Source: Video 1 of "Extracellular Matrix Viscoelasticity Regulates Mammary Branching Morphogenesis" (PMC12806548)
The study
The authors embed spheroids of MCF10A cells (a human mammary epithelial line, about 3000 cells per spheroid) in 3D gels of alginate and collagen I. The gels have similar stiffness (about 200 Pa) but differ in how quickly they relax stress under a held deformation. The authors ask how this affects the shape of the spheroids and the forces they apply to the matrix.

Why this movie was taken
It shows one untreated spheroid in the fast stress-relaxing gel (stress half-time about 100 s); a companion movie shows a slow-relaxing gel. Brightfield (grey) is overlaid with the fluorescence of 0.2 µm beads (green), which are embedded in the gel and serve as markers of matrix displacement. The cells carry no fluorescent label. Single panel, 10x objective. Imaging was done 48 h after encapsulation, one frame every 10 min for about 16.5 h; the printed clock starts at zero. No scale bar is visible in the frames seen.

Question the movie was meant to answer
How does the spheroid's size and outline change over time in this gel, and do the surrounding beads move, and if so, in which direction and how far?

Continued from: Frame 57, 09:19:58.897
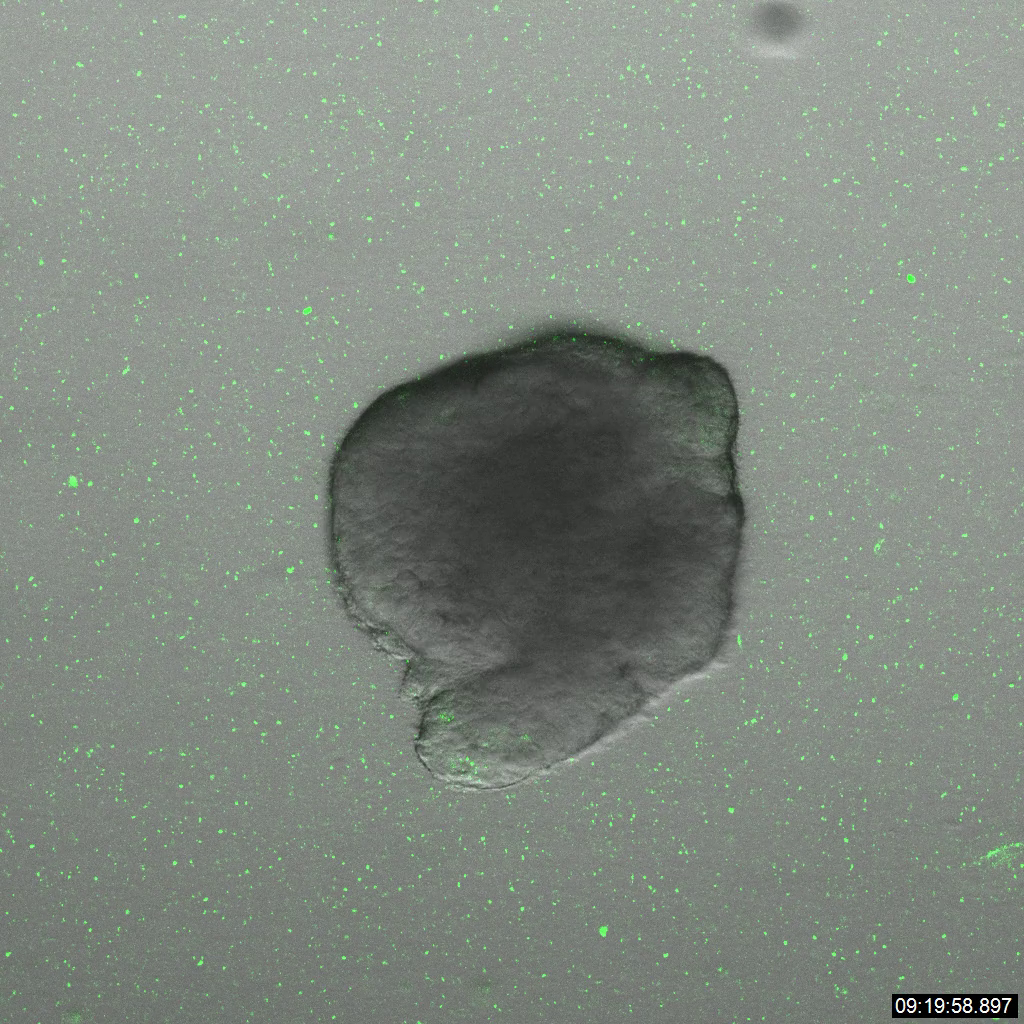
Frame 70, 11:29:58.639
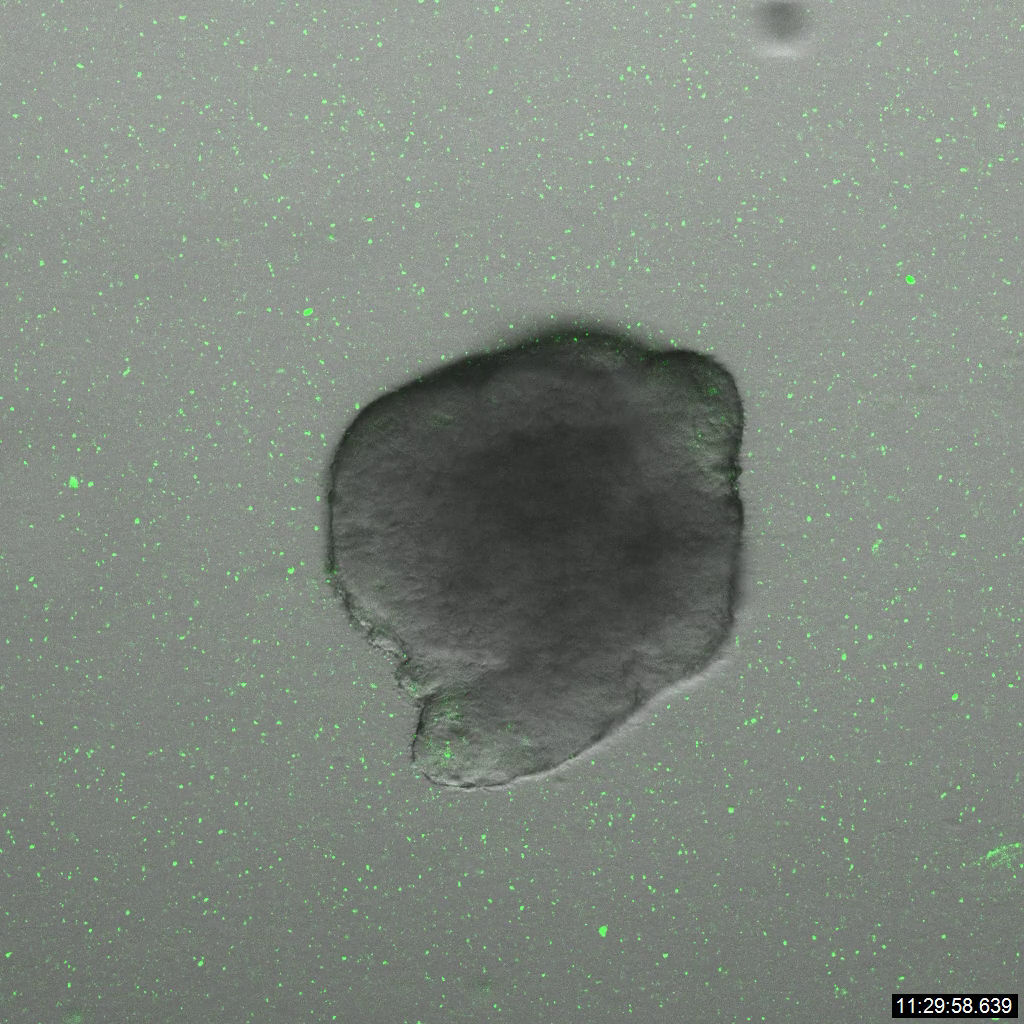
The spheroid keeps drawing the gel toward itself while its upper margin slowly swells. Most beads near the tissue move inward by another 0.2 percent or so of its width, most clearly beside the rounded lobe and the opposite flank, where they shift by 0.3–0.5 percent. Beads beyond the rising upper margin barely move. Cells probably pull on collagen around much of the surface, and at the swelling margin a local outward push may offset that pull.

The upper margin next to the rounded lobe gains one to two percent of the spheroid's width, though its edge is blurred. The rounded lobe itself advances by less than one percent, and the main body hardly widens. In the shallow cleft at that lobe's base, short spikes appear midway and bead signal strengthens along the edge, so surface cells may be gripping collagen there.

Around the irregular lobe, the pointed tab on the notch side is absorbed within about the first hour, leaving a blunter, ragged step, so it gives no evidence of lasting anchorage. The pointed corner on the opposite flank also rounds off, consistent with cortical and junctional tension shortening the surface, although focus contributes to its blur.

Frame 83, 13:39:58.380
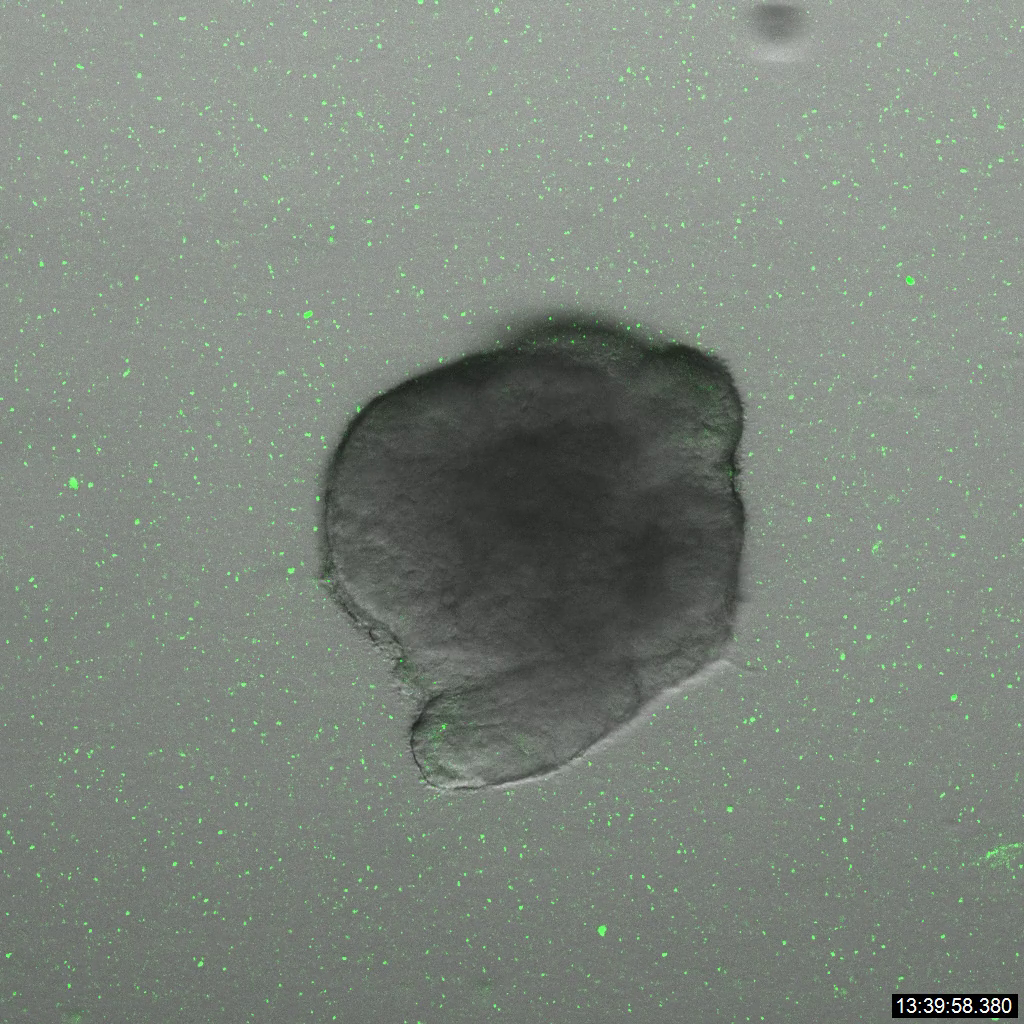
The spheroid expands slightly, mainly as a cap, while the gel around it continues to creep inward. The upper margin between the flank and the rounded lobe gradually bulges outward by about two percent of the spheroid's width, and an arc beneath it increasingly sets it off as a cap. The flank on the notch side advances by about one percent. Cells are probably flowing or growing into these regions, but the cap is blurred and focus is drifting, so part of the gain could be out-of-plane tissue coming into view.

The crease at the base of the irregular lobe is clear again, and the lobe regains a rounded shoulder. The fold therefore probably persisted, and its earlier fading need not mean that cells were drawn across it. On the opposite flank, the corner sharpens again and ends in a fine strand, possibly collagen or a thin protrusion under tension.

Most nearby beads move toward the tissue by about 0.2 percent of its width in this interval, and by about 0.4 percent beside the opposite flank, whose own margin hardly moves. Beads there have now come in by about 1.5 percent since 4:00. The cells therefore most likely exert a sustained pull, strongest where the tissue is not advancing.

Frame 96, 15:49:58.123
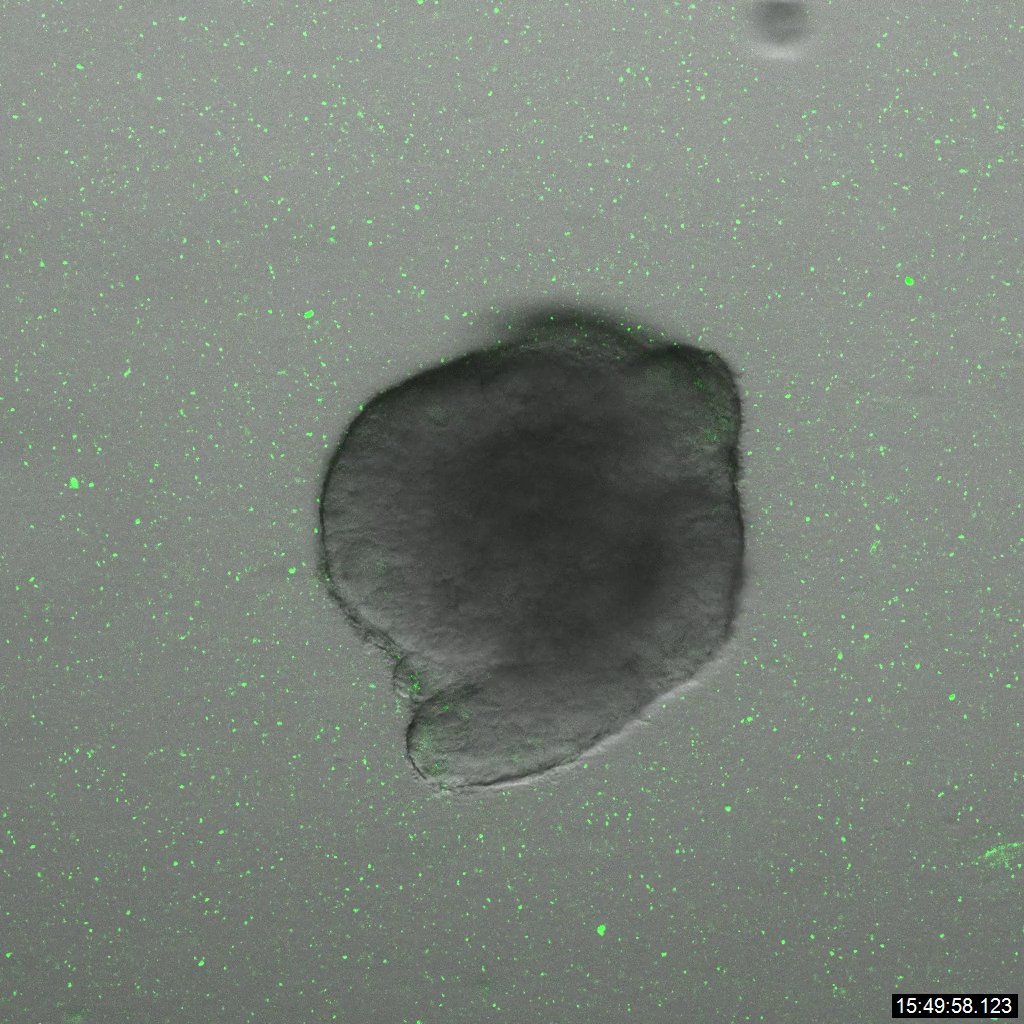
The spheroid keeps expanding locally while pulling the gel inward all around it. The cap beside the rounded lobe still gains most. Its margin rises gradually by another one to two percent of the spheroid's width, and the cleft between cap and lobe sharpens. Cells are probably flowing or proliferating into it, though its blurred edge still allows some out-of-plane tissue coming into view. The side margin and irregular lobe tip advance by one percent or less.

In the notch, cells form a small, rounded, striated tab, evident by about midway, and bead signal collects along it, so surface cells may be gripping matrix again. On the opposite flank, the pointed corner rounds off, its strand vanishes and the lobe's crease fades; their repeated coming and going makes focus a likely contributor.

More than nine in ten nearby beads shift inward, by about 0.25 percent of the spheroid's width in this interval, and the far ones follow by less. The total since 4:00 has reached about two percent beside the opposite flank but only about 0.6 percent beyond the cap. This looks like a continuing contractile pull, transmitted well into the gel. No outward displacement accompanies the cap, but its weak inward motion could reflect expansion partly offsetting the pull there.

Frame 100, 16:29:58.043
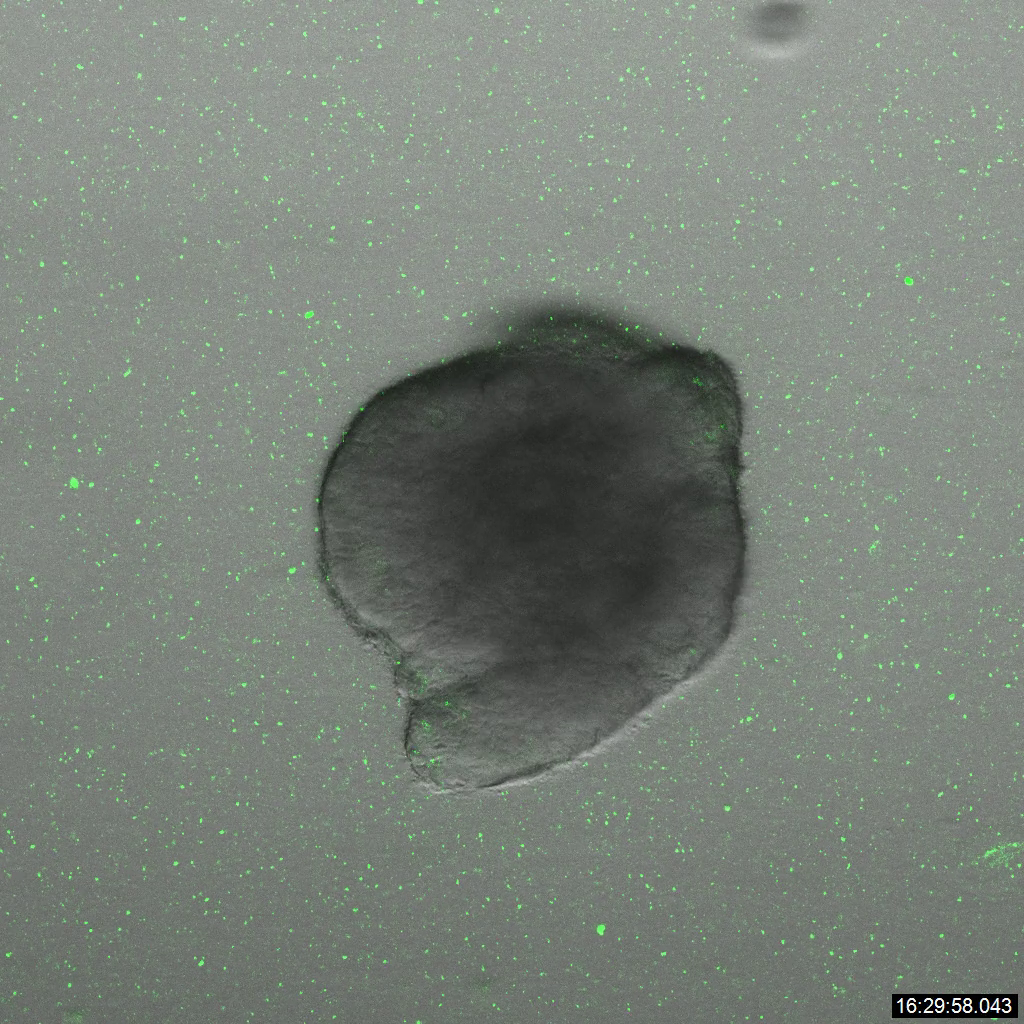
The spheroid ends the recording with little further change of outline in these last forty minutes. The cap beside the rounded lobe barely rises further, within its blur, and the other margins stay almost where they were.

The clearest change is in the notch, where the rounded tab stays distinct for about thirty minutes, then flattens against the irregular lobe as its bead signal weakens. Its cells may be rejoining the lobe under junctional tension, or the tab may be slipping out of focus; like earlier tabs here, it gives no evidence of lasting grip. The lobe's end also becomes more ragged, possibly from short protrusions.

Most nearby beads still creep inward, by less than 0.1 percent of the spheroid's width, which is the small step expected if the earlier pull continues for so short a time. Over 16.5 hours, then, the spheroid expands slowly and unevenly while the gel on all sides is drawn toward it. The persistence of the inward motion suggests sustained actomyosin traction on collagen. The fast-relaxing gel may let this strain accumulate with little elastic recoil, but the movie measures neither stress nor relaxation.

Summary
MCF10A cells cohere through cadherin junctions, generate actomyosin tension and can grip collagen through integrins, while the fast-relaxing gel should let slow loads dissipate. In this recording the spheroid stays compact and multicellular, expands slowly and unevenly, and draws the surrounding gel toward itself. No cells visibly detach and no branch forms. Early on (0–3:50), shared drift and a focus change dominate, although the notch-side flank already begins to advance. By 7:10 a crease sets off the irregular lobe as an oval mass; it fades and returns later, so focus probably contributes. The lobe advances most between 5:30 and 9:20. The rounded lobe widens mostly before 11:30, and a blurred cap beside it rises steadily from about 4:00 until 15:50.

The gel shows no consistent inward motion before about 4:00. From roughly 5:30 onward beads creep inward in nearly every interval, and the displacement accumulates. Traction on collagen during slow expansion is the likely explanation.

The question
Largely answered in this plane. Between 0:00 and 16:30 the spheroid's width grows by about 5% and its projected area by roughly 15%. After drift correction the notch-side flank and the rounded lobe each advance about 5% of the width, the irregular lobe's underside about 4%, and the cap about 10%, though its blur makes that gain uncertain. The opposite flank barely moves.

From 4:00, after the main focus shift, to 16:30, beads on all sides move toward the spheroid. Near the tissue the typical displacement is about 1.3% of its width: about 2.2% beside the opposite flank, 1.4–1.6% beside the rounded and irregular lobes, 1% beside the notch-side flank and 0.6% beyond the cap. It falls to about half at roughly twice that distance from the centre. No side shows outward displacement. There is no scale bar, out-of-plane motion is not seen, and forces are not measured.

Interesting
First, much of the margin advances while the gel outside it moves inward, so the gap closes from both sides. Cells may advance by pulling on collagen rather than only by pushing. Confidence is high for the inward motion and moderate for traction as its cause. Uniform gel shrinkage or a focus change should grow with distance from the tissue, and here displacement declines. In simulations of contractile spheroids in collagen, displacement also declines with distance, more slowly at high contractility, when force is transmitted over long range (PMC7192581). Flow of gel out of the plane remains possible. Test with 3D bead tracking, cell-free gels, and blebbistatin or β1-integrin blockade.

Second, tissue advance and inward pull are unevenly matched. The cap advances most and the beads beyond it move least; the opposite flank stays fixed and the beads beside it move most. Expansion may partly offset traction at the cap, or the cells on the opposite flank may grip better. Confidence is moderate for the pattern and low for the cause. Test with nuclear tracking in z-stacks, proliferation inhibition and collagen imaging.

Third, bead signal on both lobes redistributes and clusters within hours, unlike the smooth creep of beads in open gel. Surface cells may be carrying or internalising beads, which would contaminate displacement maps. Confidence is low because overlying gel and focus could contribute. Test with a membrane label, confocal sections and an endocytosis inhibitor.

